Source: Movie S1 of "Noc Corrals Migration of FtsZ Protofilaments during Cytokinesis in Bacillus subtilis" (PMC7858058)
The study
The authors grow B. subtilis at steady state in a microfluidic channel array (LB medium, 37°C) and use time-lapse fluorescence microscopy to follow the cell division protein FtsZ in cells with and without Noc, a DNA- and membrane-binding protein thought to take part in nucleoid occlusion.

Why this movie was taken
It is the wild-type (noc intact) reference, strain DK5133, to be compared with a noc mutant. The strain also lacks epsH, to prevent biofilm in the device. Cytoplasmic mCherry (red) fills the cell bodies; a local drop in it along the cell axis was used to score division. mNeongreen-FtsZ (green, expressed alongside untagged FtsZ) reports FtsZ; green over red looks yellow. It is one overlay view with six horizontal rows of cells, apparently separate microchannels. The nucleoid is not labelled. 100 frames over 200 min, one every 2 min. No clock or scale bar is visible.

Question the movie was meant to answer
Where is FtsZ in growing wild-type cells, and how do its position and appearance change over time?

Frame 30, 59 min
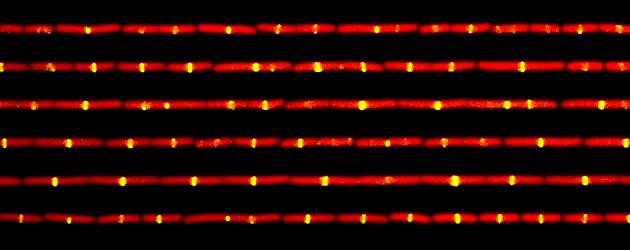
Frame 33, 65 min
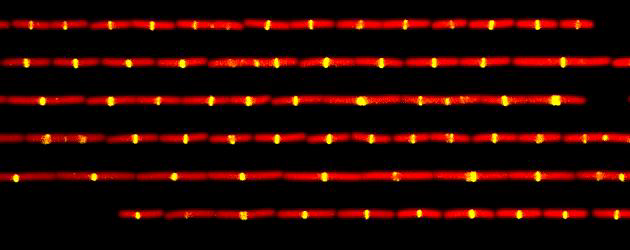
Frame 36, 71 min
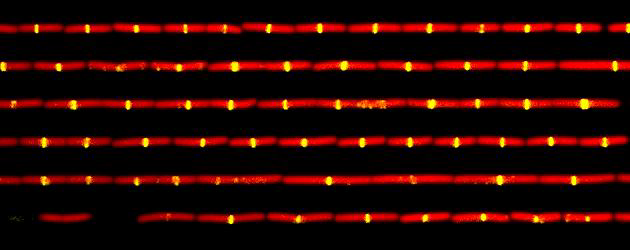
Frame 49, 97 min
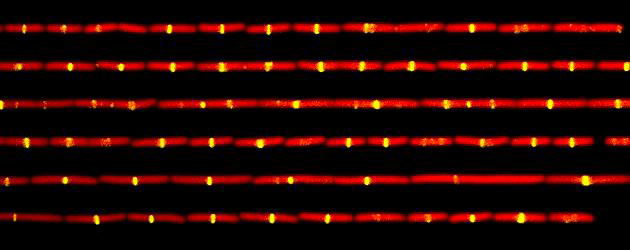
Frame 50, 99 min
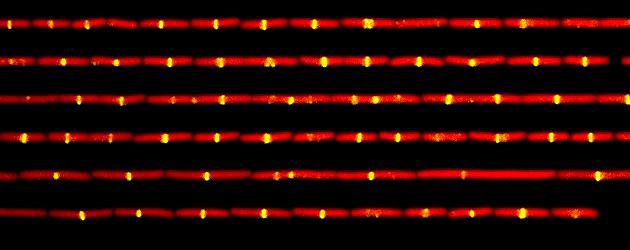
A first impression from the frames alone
A wild-type cell grows on at about normal rate while its weak FtsZ band stays near one-third of its length, fades and never divides it. Seen: one daughter gets only a faint FtsZ assembly. Its band builds, breaks up, then sits as a thin line about a third of the way along from about 97 to 107 min. It is nearly absent at 113 to 119 min and returns as faint specks at 121 min. The cell reaches well over twice its neighbours' length with level mCherry and no dip. Known: Z-rings generally need enough FtsZ filaments to mature and recruit the septal machinery. Inference: in noc+ cells, chance undersupply of condensed FtsZ can push a cell below a division threshold while elongation continues. The stable one-third position suggests a permitted site existed, so position alone may not explain the failure. Alternatives are low tagged FtsZ with normal untagged FtsZ, or a DNA damage response that inhibits division.

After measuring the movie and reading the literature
One cell's division ring fades; it keeps growing
One wild-type Bacillus cell (1 of 531 tracks) formed a weak FtsZ band at its middle, stopped building up FtsZ while it kept growing slightly slowly, and reached more than three times the typical length without dividing for the 60 minutes both its ends were in view.

FtsZ assembles the ring that bacteria need to divide. In this wild-type movie most cells form one bright ring and divide about every 30 min. One cell in row 5 does not. With both ends in view for 60.6 min it grows from 53 to 168 pixels without dividing. Of 531 tracks, 8 reach 100 pixels and only this one passes 109. This is one cell, and what caused it is untested: the movie has no nucleoid, damage or late-divisome label.

The first reader's description needs correcting. The weak band starts at midcell, splits at about 75 min, and only from about 93 min is a single band left at one-third. Fate is known only to 109 min, when the right end leaves the view. Growth is slightly slow, doubling in 36-38 min against a median of 32.6, and was so before the band faded. Its share of FtsZ relative to its sister was ordinary, near the 25th percentile of 130 pairs.

I also correct my first version. The apparent tenfold loss of FtsZ depends on the intensity floor: without a floor the total stays roughly level or falls modestly. What holds at every floor is that the total does not rise while length more than doubles, so FtsZ per length drops from the 6-37th to the 0.4-3rd percentile. Neighbours keep bright rings, so focus and bleaching do not explain it. The simplest reading is that net FtsZ build-up stopped and growth diluted what was there; dispersal below the display limit remains possible.

Is weak FtsZ why it failed to divide? The evidence is mixed. A dim cell in the same row grew long, regained a band and then divided. But of 14 other tracks with an early low-FtsZ spell, 8 were scored as dividing, some on time, 6 had no visible outcome, and none is known to have failed. Early FtsZ does not predict cycle time over 146 cycles. So early low FtsZ alone does not block division; lasting shortage might. The reverse order is possible too, because rings fall apart when late division proteins are depleted. YneA leaves rings in place, which weakens a damage-response reading.

The source paper plots a tail of long division times and a small low-density shoulder of FtsZ per length, but no passage found discusses such cells. The same laboratory's minD paper already proposes a ring threshold. No clean repeat was found in two other wild-type movies, one only viewed. This is a single example of a known kind.

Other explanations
1. Late divisome failure first, band loss second (0.3). Rings disassemble in B. subtilis when FtsW, or FtsL and PBP2B, are depleted. For: band present, then faded without constriction. Against: loss there took several cell cycles. Not excluded.
2. DNA damage response or prophage (0.1). YneA blocks septal wall synthesis but leaves FtsZ rings, which argues against YneA as cause of the fading. Untested.
3. Tagged FtsZ lost, untagged ring normal (0.05). The strain is merodiploid. For: unfloored green is roughly constant, as dilution of tag would give. Against: the cell also fails to divide.
4. FtsZ dispersed rather than short (0.2). For: unfloored totals are roughly constant. Against: unfloored density also falls to the 0.4-3rd percentile, and low-level green does not rise.
5. Focus, bleaching or frame fault (under 0.05): neighbours keep bright rings in the same frames.
6. Mutation or altered physiology: cannot tell. Growth was slightly slow before the fading.

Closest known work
Nearest: PMC7078482 (opened by passage): same laboratory and system; a threshold amount of FtsZ in the ring is needed for medial division, and minD cells are long. Left as new: one wild-type cell followed in time as its FtsZ density falls and division fails; the principle is not new.
PMC5108771 (opened by passage): rings disassemble in filaments depleted of late division proteins. Differs: engineered depletion.
PMC13396833 (opened by passage): YneA blocks septal synthesis with the ring intact. Differs: ring kept.
PMC6133276 (abstract only): FtsZ knock-down in E. coli; below a critical level cells cannot divide but stay active. Same logic, induced.
PMC4960620, PMC10504268 (abstracts only): threshold-protein and FtsZ-accumulation models.

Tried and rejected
Absolute tenfold FtsZ loss: withdrawn, because the size of the fall depends on the intensity floor. Unequal inheritance as main cause: this cell's share is about the 25th percentile. Graded dose effect: null over 146 cycles (rho 0.13); the lowest fifth by early FtsZ does have the longest mean cycle, 33.1 min against 26.9-31.8, and early total FtsZ correlates with cycle time at rho -0.31, but birth length does so at -0.38 and so confounds it. Bleaching, focus, frame faults: neighbours unaffected. Growth arrest: elongation stays exponential. Many automatic tracks end 'lost' and some septa flicker, so rarity applies to tracked cells only.

